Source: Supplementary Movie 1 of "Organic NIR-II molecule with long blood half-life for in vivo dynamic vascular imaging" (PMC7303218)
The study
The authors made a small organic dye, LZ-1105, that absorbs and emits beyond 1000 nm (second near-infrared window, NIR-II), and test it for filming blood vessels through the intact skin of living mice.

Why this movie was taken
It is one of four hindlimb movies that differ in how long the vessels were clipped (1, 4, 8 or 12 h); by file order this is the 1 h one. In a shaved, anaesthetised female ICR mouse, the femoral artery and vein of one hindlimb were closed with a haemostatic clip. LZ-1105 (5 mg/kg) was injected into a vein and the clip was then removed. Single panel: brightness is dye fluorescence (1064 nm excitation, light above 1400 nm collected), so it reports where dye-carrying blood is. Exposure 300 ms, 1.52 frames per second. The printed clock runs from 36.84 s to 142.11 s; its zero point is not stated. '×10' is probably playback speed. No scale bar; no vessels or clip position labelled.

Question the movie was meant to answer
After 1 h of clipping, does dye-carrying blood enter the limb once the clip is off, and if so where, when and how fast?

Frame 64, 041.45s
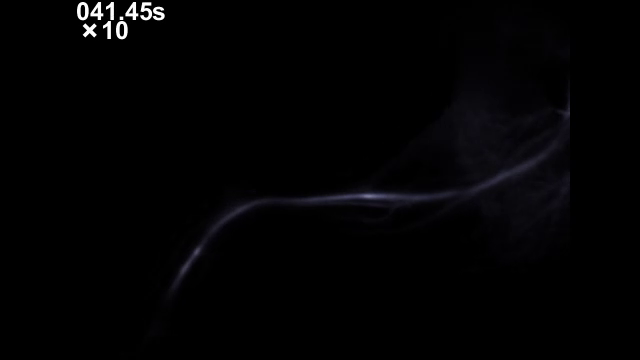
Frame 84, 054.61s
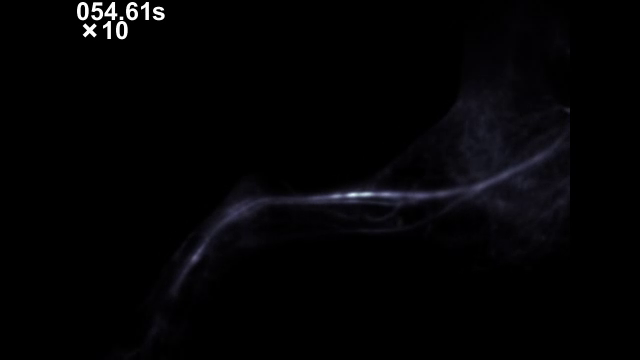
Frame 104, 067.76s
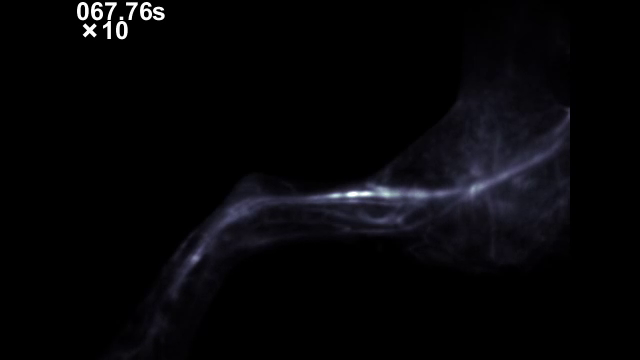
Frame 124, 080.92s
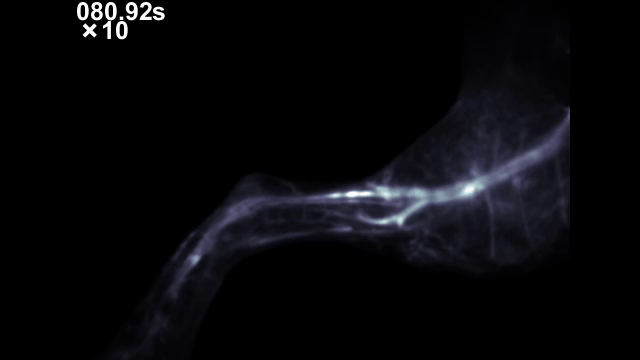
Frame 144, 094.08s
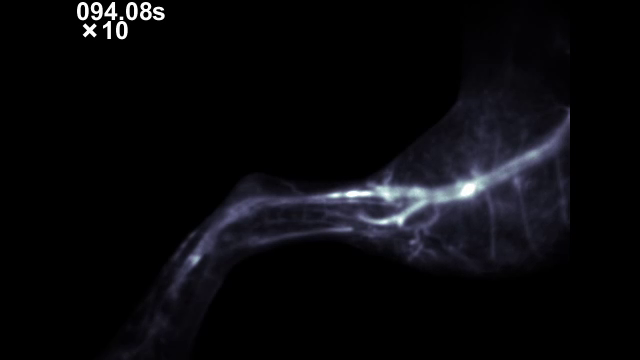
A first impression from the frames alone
The probable femoral vein fills from both sides of a segment just below the groin, and that segment fills last. Seen: from about 63 s a broad band spreads bodyward from the upper-side branch. It reaches the area of the thigh-tributary junction by about 68 to 70 s and has advanced little at 72 s. Meanwhile the groin spot and the trunk on its body side are already filling. The stretch between them is still a narrow lane at 69.74 s and broadens only by 75.66 s, once the thigh tributary is strongly filled. The notes describe the broadening in two steps but not this pause. Inference: the pause could be a closed valve, a vein segment still compressed or in spasm after clipping, or simply undyed tributary blood diluting the vein. The clip position is not labelled, so a clip site is only a guess.

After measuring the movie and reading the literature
Leg vein fills as two separately timed bands
In one mouse, the stretch of thigh vein that seemed to stall after the clip came off did not stall in the part that could be followed: dyed blood from farther down the leg ran straight through along one side, and the other side brightened later, in step with a joining side vein.

This rests on one filling event in one mouse. No unclipped limb was filmed during filling, and no Doppler, histology or clip position is available, so cause is inferred.

When blood returns to a clipped leg, the main thigh vein is fed by the lower leg and by side veins, and each becomes dyed at its own time. The first reader saw a stretch below the groin stay narrow while both neighbours filled, and suggested a valve, a damaged segment, or dilution by undyed blood.

The late broadening is real; a pause is not seen where it can be tested. Along the upper side of the straightened trunk, dyed blood passes the side-vein junction without stopping: 8.3 px/s before s=90 and 15.3 px/s from there to s=133. Synthetic holds of two to four frames were recovered by the same method. Beyond s≈135 the groin spot hides the front.

Along the lower side, a dye pulse from the side vein crosses at 10.6 px/s between frames 94 and 101. Lasting broadening comes when the side vein becomes strongly dyed. The lower band copies the side vein in 6 of 6 time windows (r=0.92-0.98), above the maximum of 0.76 among 300 other pixels, with a lag growing from 1 to 6 frames along the vein. The upper band copies the upstream trunk in 6 of 6 windows (r=0.71-0.92), but this is weaker evidence: some unrelated pixels reach 0.85, and another vessel 0.65-0.81. Across the width the match changes sides within about 3 px.

'Fills last' is mixed. The body-side venous lane reaches half-rise at frame 111 (115 with tissue subtracted), against 106 and 112 in the segment. Measured over the whole width, however, the segment is later than the trunk just bodyward (110 against 103); I attribute this to artery, tissue and another small vessel. The groin spot does brighten early, so 'both sides' is partly right.

Of the reader's ideas, less-dyed tributary blood is supported, as a separate band rather than uniform dilution; a closed valve is contradicted in the tested stretch; mild narrowing is possible. One shared lumen is likely (about 70%) but not proved: late profiles show one peak at 4 of 6 positions and two at the others.

Other hindlimb movies cannot test this (0 of 3). The paper's clipped-limb figures measure first fronts and branch fronts only, and Fig. 2c shows unclipped limbs after filling. The nearest opened idea is portal streamline flow, itself disputed. The modest lesson: a late-brightening vein segment need not be blocked.

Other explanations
1. Two parallel overlapping veins, or the side vein running beside the trunk before joining near the groin spot (about 20%). For: separate peaks at s=96 and 112; lower pulse stays distinct to s≈142. Against: single peak at 4 of 6 late positions. Projection cannot settle it.

2. Closed valve or stagnant segment (about 3%). For: late broadening; no test beyond s≈135. Against: 2 of 2 tracked fronts pass at 10-15 px/s before it widens.

3. Vein segment compressed or in spasm at the clip site (about 7%, as a contributor). For: clip position unlabelled; the speed-up past s=90 would also fit a narrower lumen. Against: open to flow; Fig. 3a, only a schematic, draws the clip near the top of the thigh.

4. Display or codec artefact (minor). Steps every 30 frames look like keyframes, and the whole limb brightens from about frame 89, which feeds the impression of early body-side filling. Against as main cause: the lag grows along the vein in both bands. Saturated pixels number 19-47 over frames 98-121.

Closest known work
Nearest opened: PMC11639830, a review of portal-vein 'streamline flow'. Same: joined venous streams said to stay partly unmixed. Differs: human portal vein, indirect evidence, and the review calls the theory controversial. Left as new: only a directly filmed example in a mouse thigh vein.

PMC7303218 (source, opened): same movie; first front and branch front measured, return filling not.

PMC5862886 (opened): NIR-II dye fronts used for blood speed; the passages returned for 'laminar', 'vein' and 'femoral' had nothing on venous streams.

Abstract only: PMC2626246, ICG dynamics in mouse hindlimb ischaemia.

Recalled, not tested: laminar venous filling in retinal fluorescein angiography and CT mixing artefacts from undyed inflow; checks did not return a paper stating this.

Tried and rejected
A whole-width half-rise mixes artery, tissue and both bands and gives the 'fills last' pattern. The upper-band tracker jumped to the groin-spot rise beyond s≈135, so fits stop at s=133. Over s=52-152 the unedited upper fit gave 8.7 px/s, and 6.0 px/s for s=102-152, an apparent slowing produced by that jump. The lasting lower-band rise tracked less cleanly (R2 0.85). Groin spot and bodyward lane follow the side vein only loosely (r 0.71 and 0.57), so the streams are not traced beyond the spot. The movie 2 kymograph could not test a venous front. No absolute speed is given: no scale bar.

